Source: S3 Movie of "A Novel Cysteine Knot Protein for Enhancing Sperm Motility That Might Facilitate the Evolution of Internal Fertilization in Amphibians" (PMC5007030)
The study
The authors look for the gene encoding sperm motility-initiating substance (SMIS), a protein of the egg jelly of the newt Cynops pyrrhogaster, make short synthetic peptides from its sequence, and test them on sperm of several amphibians with different modes of reproduction.

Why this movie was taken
It is part of the test of one peptide, P3, on a frog that fertilises externally. Rhacophorus arboreus lays its eggs in a viscous foam nest on trees. Sperm taken from the testes were suspended in 10-fold-diluted modified Steinberg's salt solution (hypotonic) containing 1 mM P3. Single panel, greyscale, unlabelled live sperm under a phase-contrast microscope (10x or 20x objective, room temperature), recorded with a high-speed camera. No fluorescent marker. 362 frames; the frame interval, the time after suspension and the scale are not given, and no clock or scale bar is visible in the frames supplied. This file has no untreated control.

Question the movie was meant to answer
Do R. arboreus sperm move in hypotonic solution containing P3, and if so, in what manner and how steadily?

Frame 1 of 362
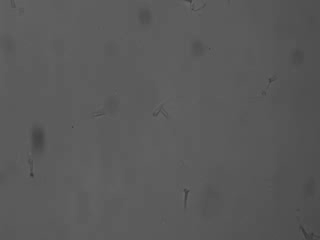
The system is the sperm of a foam-nesting tree frog, suspended outside the body. In most externally fertilising frogs, sperm stay quiescent at the osmolality of the testis, and the drop in osmolality at spawning switches on dynein-driven sliding of axonemal microtubules. In the internally fertilising newt, SMIS in the egg jelly provides the trigger instead. *Rhacophorus* sperm must also work in viscous foam. Other studies describe a corkscrew-shaped head and a stout tail containing two axonemes within a large array of extra microtubules, whose winding and unwinding is thought to rotate the head like a screw.

The experiment asks whether P3, a peptide from the newt protein, supports movement in this frog's sperm. Because the medium is itself hypotonic and the file has no untreated control, movement alone could not be credited to P3.

At this moment, sparse, mostly separate cells lie in the medium. Several are bent or forked: near the centre, two short rods meet at an angle, probably head and tail or a folded tail, while another cell is a straight shaft with a thickened end. Head and tail cannot be assigned securely, nor the coils resolved. The differing postures could be beat phases or resting shapes; one still cannot show whether the axonemes are active.

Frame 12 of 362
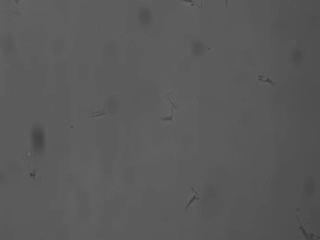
At least six of these sperm are motile: their axonemes are probably generating force, so the differing postures in the first frame were not all resting shapes. The central cell goes from a V to a Z, straightens, then bends into an angular hook. The cell below it tilts while a short arm swings out from its thick end. The cell at left stays upright at first, then swings over and foreshortens about its dark end. A cell at the top edge and one at the upper left corner also change shape. Nearby specks barely shift, so flow cannot explain this. At this scale viscosity stops passive motion almost at once, so continuing movement needs dynein working on ATP.

The cell at right turns until its end appears as two pairs of dots beside a shaft. Gyres of a short coil crossing the focal plane would look like this, so part of the cell is probably wound, though head and tail cannot be told apart.

The cells act out of step and gain little ground. The paired-rod cell left of centre and the group at lower right hardly change, so activity is uneven. Whether P3 or low osmolality drives it remains open.

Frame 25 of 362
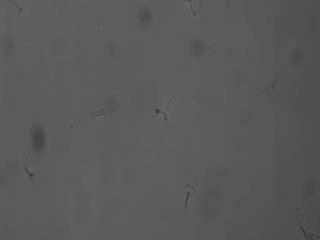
The active sperm keep cycling through postures rather than swimming away, which suggests that their axonemes work repeatedly. The left cell extends again at once, stays upright for most of the interval, then swings over to the same side, about 16 frames after it last did so: a long upright phase and a quick swing, for a second time. The cell below centre barely moves until late, when its shaft swings upright and its thin arm curves over. At the top edge, an arm ending in a small loop is withdrawn from view and shown again about 11 frames after its first appearance. The corner cell stays active too.

The central cell opens into a V, then its thick arm shrinks to a dark spot, probably turning toward the viewer, while the thin arm ends in a small curl. This favours three-dimensional rotation over purely planar bending, as expected if tail winding turns the cell, although the winding itself is unresolved. In the cell at right, the paired dots give way to two short parallel bars beside the shaft, again what a short coil would show from the side. The paired rods and the lower-right group remain almost still.

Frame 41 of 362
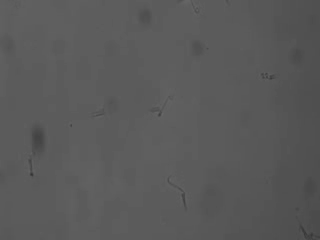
The sperm below centre now shows movement within one cell: its thin arm uncurls from a tight hook into a wide arc, sweeps across to the other side and ends in an S, while its thick shaft only tilts. Rotation of a fixed shape would hardly do this, so the thin part probably changes curvature as dynein slides its microtubules. A travelling bend or an unwinding coil would both fit.

The central cell reorients quickly and shows its build: a thick stub, a short straight link, a small ring, and a long thin limb running on from the ring. The curl is therefore not the tip of the cell but a tight turn or coil partway along it, seen end-on; it then lies beyond the link with only a faint piece in focus past it.

The cell at right shortens, turns and again ends as a double row of dots, as a short helix would look when its gyres cross the focal plane. The return of this pattern about 31 frames after its first appearance makes a lasting coil more likely, though it is not assignable to head or tail. The left cell swings over, foreshortens, comes up on the other side and again stays upright. The paired rods and lower-right group remain almost still.

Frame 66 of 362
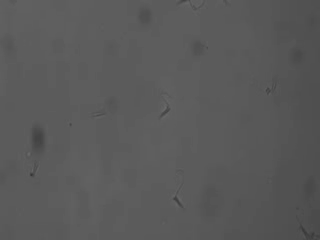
The sperm are rotating in three dimensions, and at least two do so cyclically. The central cell passes from paired rods with a curled thin arm, through a faint extended shape, to an elbowed shaft, then repeats that series about 15 frames later. The change is gradual from frame to frame, so this is one turn of a largely fixed shape, probably driven by its axonemes.

The cell below centre holds its thin arm out sideways in a hook, then the arm foreshortens, nearly vanishes and returns upright, still hooked, while the shaft tilts only slightly. Swinging out of focus explains this better than a planar beat.

The left cell swings over twice more, 14–20 frames apart. Each time it leans to one side, foreshortens to two short strands, reappears on the other side and comes upright, always about a dark lower end that stays put. A cell stuck to the glass by that end and sweeping a cone would look like this, and adhesion would explain its lack of progress.

In the cell at right, the dots give way to a shaft of two parallel strands with a faint looped part beside it, compatible with a hollow coil viewed at different depths. The paired rods and lower-right group still barely change.

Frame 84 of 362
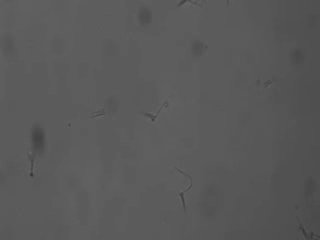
The sperm show two tempos. At the top edge, one cell passes from a U-shaped arm to a terminal loop to an outstretched form, then repeats the series about ten frames later, as it has since the start. This is steady, cyclic axonemal activity, and each step is gradual, so no faster rhythm is hidden.

The cell below centre changes slowly and in one direction: its thin arm's hook opens from the tip while the remaining bend shifts toward the thick shaft and sharpens. Because the arm's curvature is redistributed, an active bend moving along it, or unwinding, fits better than simple rotation, though some tilting is likely.

The right cell gives the clearest view of its form. It foreshortens to a dark clump, then opens into a shaft of two parallel strands with a separate, hollow ring, joined by a thin link. The ring is probably a short coil seen end-on, the same part that earlier showed as paired dots from the side.

The central cell keeps turning, and its ring returns too. The left cell leans, shrinks almost to its fixed dark end, then extends on the other side, completing another sweep of its cone. The paired rods remain inactive.

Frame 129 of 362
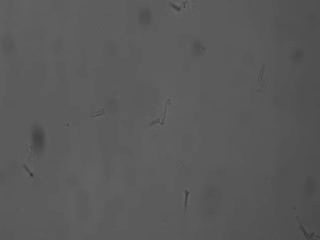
The sperm remain active without advancing, and rotation of a folded cell explains the central one. Early on, a thin limb runs out from its thick arm, makes a tight turn and comes back alongside as a second limb: a hairpin, so the tail is folded back on itself. The cell then passes through paired rods, a faint extended form and an elbowed shaft, foreshortens to a dark spot and ends as a ringed V that has closed to a hook. The paired rods return about every 15 frames, so its pace is fairly regular.

The cell below centre first tightens the bend beside its thick shaft, then its thin arm quickly swings over and leaves the focal plane, while the shaft only rocks. Spinning about the shaft's long axis could carry a bent arm round this way, so active bending and rotation may both contribute.

The left cell completes further sweeps about its dark end, 18–19 frames apart. The right cell shows its ring again, about 29 frames after the last, which supports a coil turning with the cell. The top cell repeats its loop every 10–11 frames until about frame 115, then reorients and holds a thick V, so a steady rhythm can break off. The paired rods remain still.

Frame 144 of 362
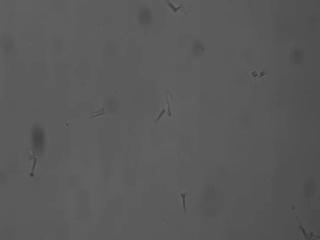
The central sperm completes another rotation at its usual pace. Its V tilts while the thin arm bows outward and the thick arm resolves into paired rods. The cell then foreshortens until only a dark stub and a faint detached stretch of thin arm are in focus, and it returns through an elbow to a V within about 15 frames, as in earlier turns.

The right cell swings from upright parallel strands, with a pale ring below them as the coil passes out of focus, to two side-by-side clusters of paired dots. The ring and the dots fit one short coil seen end-on and then from the side; the second cluster is probably the shaft seen nearly along its length, so this part may be wound too.

The left cell leans, foreshortens to two strands, reappears on the other side of its fixed end and stays upright, so it keeps to its tethered rotation. The cell below centre merely rocks its shaft, while a faint, shape-changing filament beyond it is probably its defocused thin arm. The top cell now largely holds its V, with only its far end changing. The paired rods remain still.

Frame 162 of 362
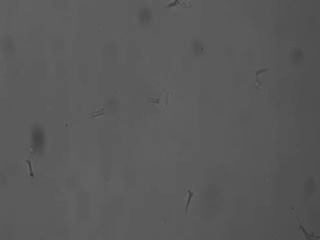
The attached left sperm makes another full turn. Its free end leans one way, the cell foreshortens, swings to the opposite side, stays upright and then regains its starting posture about 16 frames later, all about the same dark end. The order of these phases has been the same in every turn, so it rotates in one sense, as a tethered cell sweeping a cone would, probably with axonemal force working against adhesion.

The central cell foreshortens to paired rods on schedule, about 15 frames after it last did, but then opens into a different view: a long straight arm joined to the rods through a small, tight turn. Its axis of turning has therefore probably tilted rather than its pace changed. The cell also shifts, by less than its own length, and part of it is folded or wound.

The right cell passes through two dark knobs joined by a thin bridge, with a fine filament running on from one of them, then opens into an angled shaft with a pale ring. The knobs are probably the shaft and the short coil, each seen end-on. Below centre, a small loop opens slowly and closes. The top cell's V changes little until late, when it swings; the paired rods stay still.

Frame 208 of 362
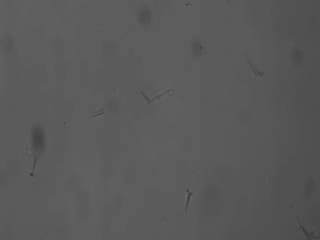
The sperm go on turning almost in place, and the central cell carries its folds round rather than unwinding for good. Its thick arm stands up, then narrows to a dark tip joined through a link and a small ring to a long thin arm. A V forms three times, about 15 frames apart, with foreshortened views between, and the interval ends with a V whose thin arm finishes in a ring. The ring's return supports a persistent turn or coil; the zigzag seen on the way may be active bending or a tilted view.

The left cell sweeps about its fixed dark end three times, 16–17 frames apart and always in the same order, so its tethered rotation is steady here, with a slow upright phase and a fast foreshortened one in each turn.

The right cell passes from a clump to a two-strand shaft with a hollow ring, joined by a thin link, and then to parallel strands: again a short coil seen first end-on. Below centre, a small loop opens and closes as the shaft rocks. The top cell drifts or turns mostly out of view; the paired rods stay still. Activity is sustained, but still yields no clear progress.

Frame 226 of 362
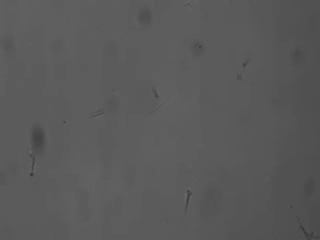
The sperm keep generating force, and the central cell's turning again yields no net travel. Its ringed V foreshortens to a dark stub, with the thin arm almost lost from focus. The paired rods then reappear apart from a small forked piece and rejoin it before the cell bends into a zigzag whose thin arm ends in an open hook. It finishes with the thin arm nearly straight, lying across the end of the paired rods. The ring has not returned 18 frames on, but the open hook is probably the same turn seen at an angle, so it need not have unwound.

The right cell's short coil shows as a ring beside the strands, then in line with them as two pairs of dots with a fine filament running on. It ends as two dark bodies with a narrow link, probably coil and shaft foreshortened.

The tethered left cell stays upright unusually long, then foreshortens and re-extends within about six frames. This turn takes about 24 frames against the usual 16–18, so its pace is not perfectly even. The part of the top cell still in view repeats its changes about ten frames apart, a return of its earlier rhythm. The cell below centre barely moves, and the paired rods left of centre remain still.

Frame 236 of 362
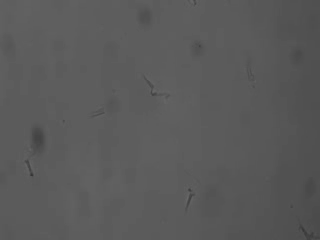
The sperm keep turning, and the central cell shows its curl again. Its paired rods and straight thin arm hardly change at first. The rods then narrow to a wedge, a straight link comes into focus, and within about four frames the cell swings through an elbow into an L, with a small loop at the bend and a curled end. It then only tilts slowly. The curl was out of sight for only about eight frames since the open hook of the last turn, which favours a persistent turn or winding that had tilted out of view over unwinding and rewinding.

The right cell goes from two linked dark bodies through a terminal loop to parallel strands, again fitting one cell with a wound part seen from different sides. The left cell stays upright, shows a kink at its free end, then leans to the other side of its fixed base, about 16 frames after its last lean, so it is back at its usual pace. Below centre, the shaft leans slightly while a faint filament curves beyond it, probably its defocused thin arm. The top cell's dark form reappears after about ten frames. The paired rods stay still, and no cell makes clear headway.

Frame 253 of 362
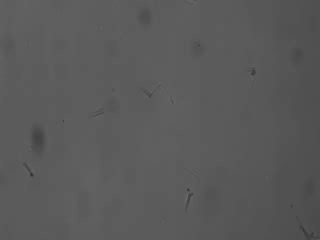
Three of these sperm again return to an earlier posture at their own intervals, which strengthens the case for cyclic turning, probably driven by their axonemes. The central cell's zigzag tilts upright, foreshortens to a dark wedge, opens into a V, and is a zigzag with a curled end again about 14 frames later, close to its usual 15. It finishes as a V, with a further piece in focus beyond the thin arm, joined to it by a faint line. This is probably the outer limb of the folded tail, which is often out of focus.

The tethered left cell foreshortens within three frames, stays upright on the other side, then swings back to its starting lean after about 16 frames, fast and slow phases included. The right cell passes from parallel strands through two linked bodies to a compact knot, probably shaft and coil seen nearly end-on together. The top cell's dark form recurs about every ten frames, so its rhythm holds although little of it is in view. Below centre, the shaft hardly rocks, and no cell makes headway.

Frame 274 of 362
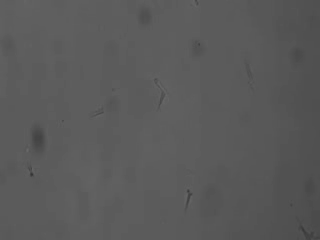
The central sperm's hairpin comes into clear view again, and axonemal force probably carries this folded shape round. The cell foreshortens to a dark wedge, shows paired rods beside a small forked piece, as in an earlier turn, then opens through a hook into an inverted V. Here the arm from the rods reaches a small loop, and a thinner limb runs back from it; by the end that limb lies nearly alongside the arm. The loop is therefore the turn of the hairpin, and the form matches the hairpin seen near frame 94, so the fold has lasted through many rotations.

The right cell opens from its knot into a two-strand shaft with a distinct hollow ring, which swings below it before parallel strands return. The ring has now recurred several times with the same link to the shaft, as expected of a short coil seen end-on once per turn. The tethered left cell regains its lean after about 15 frames, again following an upright phase, then lingers foreshortened for about eight frames, so the slow phase is not always the upright one. Below centre, the shaft barely rocks. No cell makes clear headway.

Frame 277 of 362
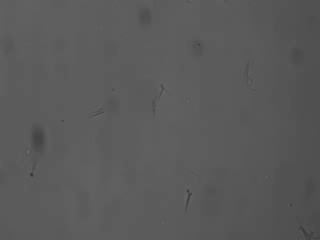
The sperm are turning smoothly, in small steps from one frame to the next. In the central cell, the thick arm swings from one side through vertical to the other and its joint with the folded limb drops out of focus. The hairpin meanwhile foreshortens to a small fork, and the thick part then reappears as faint paired rods joined to it by a stepped link. Folded limb and rods change together, as expected if axonemal force carries a largely fixed shape round, though some flexing at the joint is possible.

The tethered left cell sweeps across its fixed dark base in three frames, its free part appearing as two strands, as it has each time it foreshortens, so this part is doubled or hollow like the paired rods. The right cell's strands separate and a small ring-like end returns, again compatible with a coil. Below centre the shaft stays put while a faint filament beyond it comes into focus. The paired rods remain still.

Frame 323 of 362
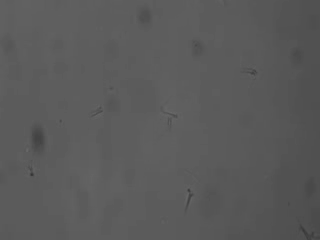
The sperm keep turning at their own paces. The right cell passes from parallel strands to a dark, hooked clump, opens into a two-strand shaft with a separate ring below and then a trailing filament, and returns to strands and a hooked end about 31 frames after the first. The ring supports a coil seen end-on and carried round by axonemal force.

The central cell drops almost out of focus, returns as a dark wedge and unfolds through a hook into an extended S. It then shows its hairpin as an inverted V about 30 frames, or two turns, after the last one, foreshortens to paired rods, and ends with thin arm, shaft and paired rods together. The repeated form supports a lasting fold. The cell also shifts by well over half its extended length, against the slight drift of nearby specks, but this mostly retraces an earlier displacement the other way, so it looks like wandering rather than headway.

The tethered left cell crosses its fixed base three times, 16–19 frames apart and in the same order as before, so its rotation is steady. Below centre, the shaft barely moves. The paired rods tilt slowly in one direction, without cycling.

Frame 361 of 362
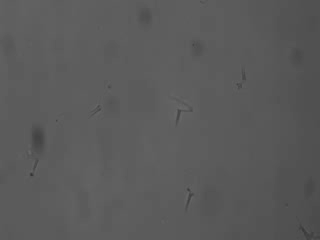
The sperm stay active to the end of the recording, turning with little travel. The central cell foreshortens to small paired rods about every 15 frames, opens through an elbow and a nearly straight form, then shows shaft, short link and long thin limb together as a Z, with the thin limb itself turning back at its end. Several limbs in one view again support a tail folded more than once, probably carried round by axonemal force. The cell drifts little further overall and reverses part of its last shift, so directed headway is not supported.

The right cell again shows a shaft with a ring, then strands, then a shaft with an end clump, and the ring once more, about 28 frames later. The left cell completes two more sweeps, 15–16 frames apart; its dark end stays put while specks drift, supporting adhesion. The paired rods move less than the specks and keep tilting slowly one way, as an inert, partly held cell turned by the drift might.

Activity is thus sustained and mostly rotational, at a fairly steady pace within each cell. Without an untreated control, P3's contribution cannot be separated from that of hypotonicity.

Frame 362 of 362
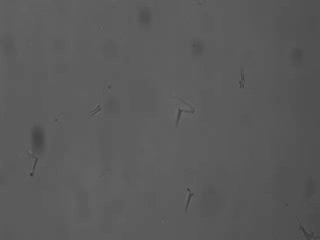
The sperm are still active in the last frame. The right cell changes most plainly in this one step: the clump beside its shaft swings into line below it and resolves into two short parallel pieces. That is what its short coil would look like as it turns from an oblique to a side view, probably driven by the axonemes; this cell's whole turn is nonetheless slow, about 30 frames. The central cell barely moves and keeps its Z. The bend between link and thin limb looks slightly rounder, too small a change to call flexing.

A bent, thin limb is clear at the free end of the tethered left cell, as it was at this phase of several earlier turns, so this tail is probably folded too, like the central one. The cell below centre and the paired rods do not visibly change. Nothing here adds evidence for headway or for P3's specific role.

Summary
Frog sperm move when axonemal dynein uses ATP to slide microtubules. In other work, *Rhacophorus* tails contain two axonemes within a large microtubule array, and winding of that array is thought to rotate the head.

Here, at least six sperm were active by frame 12. They acted out of step, each turning at its own pace. The top-edge cell repeated a cycle about every 10 frames until frame 115, reoriented, and showed the same rhythm again from about frame 220 until it left view near frame 313. The central cell turned about every 15 frames. The left cell swept a cone about a fixed dark end in one sense, some 20 turns averaging 17 frames (range 14–24). The right cell took roughly 30 frames (ring to ring 28–43). By frame 41 the thin arm of the cell below centre was changing curvature; after about frame 129 this cell mostly rocked or stayed still. The paired rods only tilted slowly.

The central tail was folded into a hairpin, seen at frames 93–96 and again at 270–274 and 301–304. The right cell joined a two-strand shaft to a short coil, seen as a ring end-on and as paired dots from the side. Activity lasted to the end, with little travel. Frame numbers cannot be converted to seconds.

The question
The movie answers this partly. Some *R. arboreus* sperm clearly move in hypotonic solution containing P3. Their motion is mostly rotation nearly on the spot of folded or coiled cells, with some bending. It is sustained, and fairly steady within a cell: compare the left cell at frames 253, 268 and 287, or the top cell's loop at frames 17, 27 and 38. It differs between cells, and can pause or stop. The right cell shifted in the same direction as the specks. The central cell wandered by less than a cell length and mostly retraced its path, so steady forward swimming was not seen. Without an untreated control, P3's effect cannot be separated from hypotonicity, and no speed or frequency in seconds can be given.

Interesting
1. The central tail is folded and the right cell is coiled, and both turn as largely fixed shapes (frames 94, 182, 258, 271). These forms could be natural winding, or hypotonic swelling could have bent the tail. I am fairly sure of the shapes, unsure of their cause and of which part is head. Fix sperm across osmolalities for electron microscopy, and image live cells in 3D.

2. The left cell keeps its dark end in place while specks drift, so it is probably stuck to the glass, which makes it a natural tethered-rotation assay (fairly sure). It turns in one sense throughout, with no sign of alternating winding and unwinding at this resolution. Adhesion and thin medium may hide propulsion that works in foam. Compare non-stick chambers and viscous media, tracking rotation and travel.

3. Activity differs between cells: turns last from 10 to 30 frames, and the cell below centre quietens after early movement. Differences in maturity, ATP, membrane damage, folding or adhesion could explain this; the difference is clear, its cause a guess. Combine viability and calcium dyes with single-cell tracking, with and without P3 at matched osmolality.

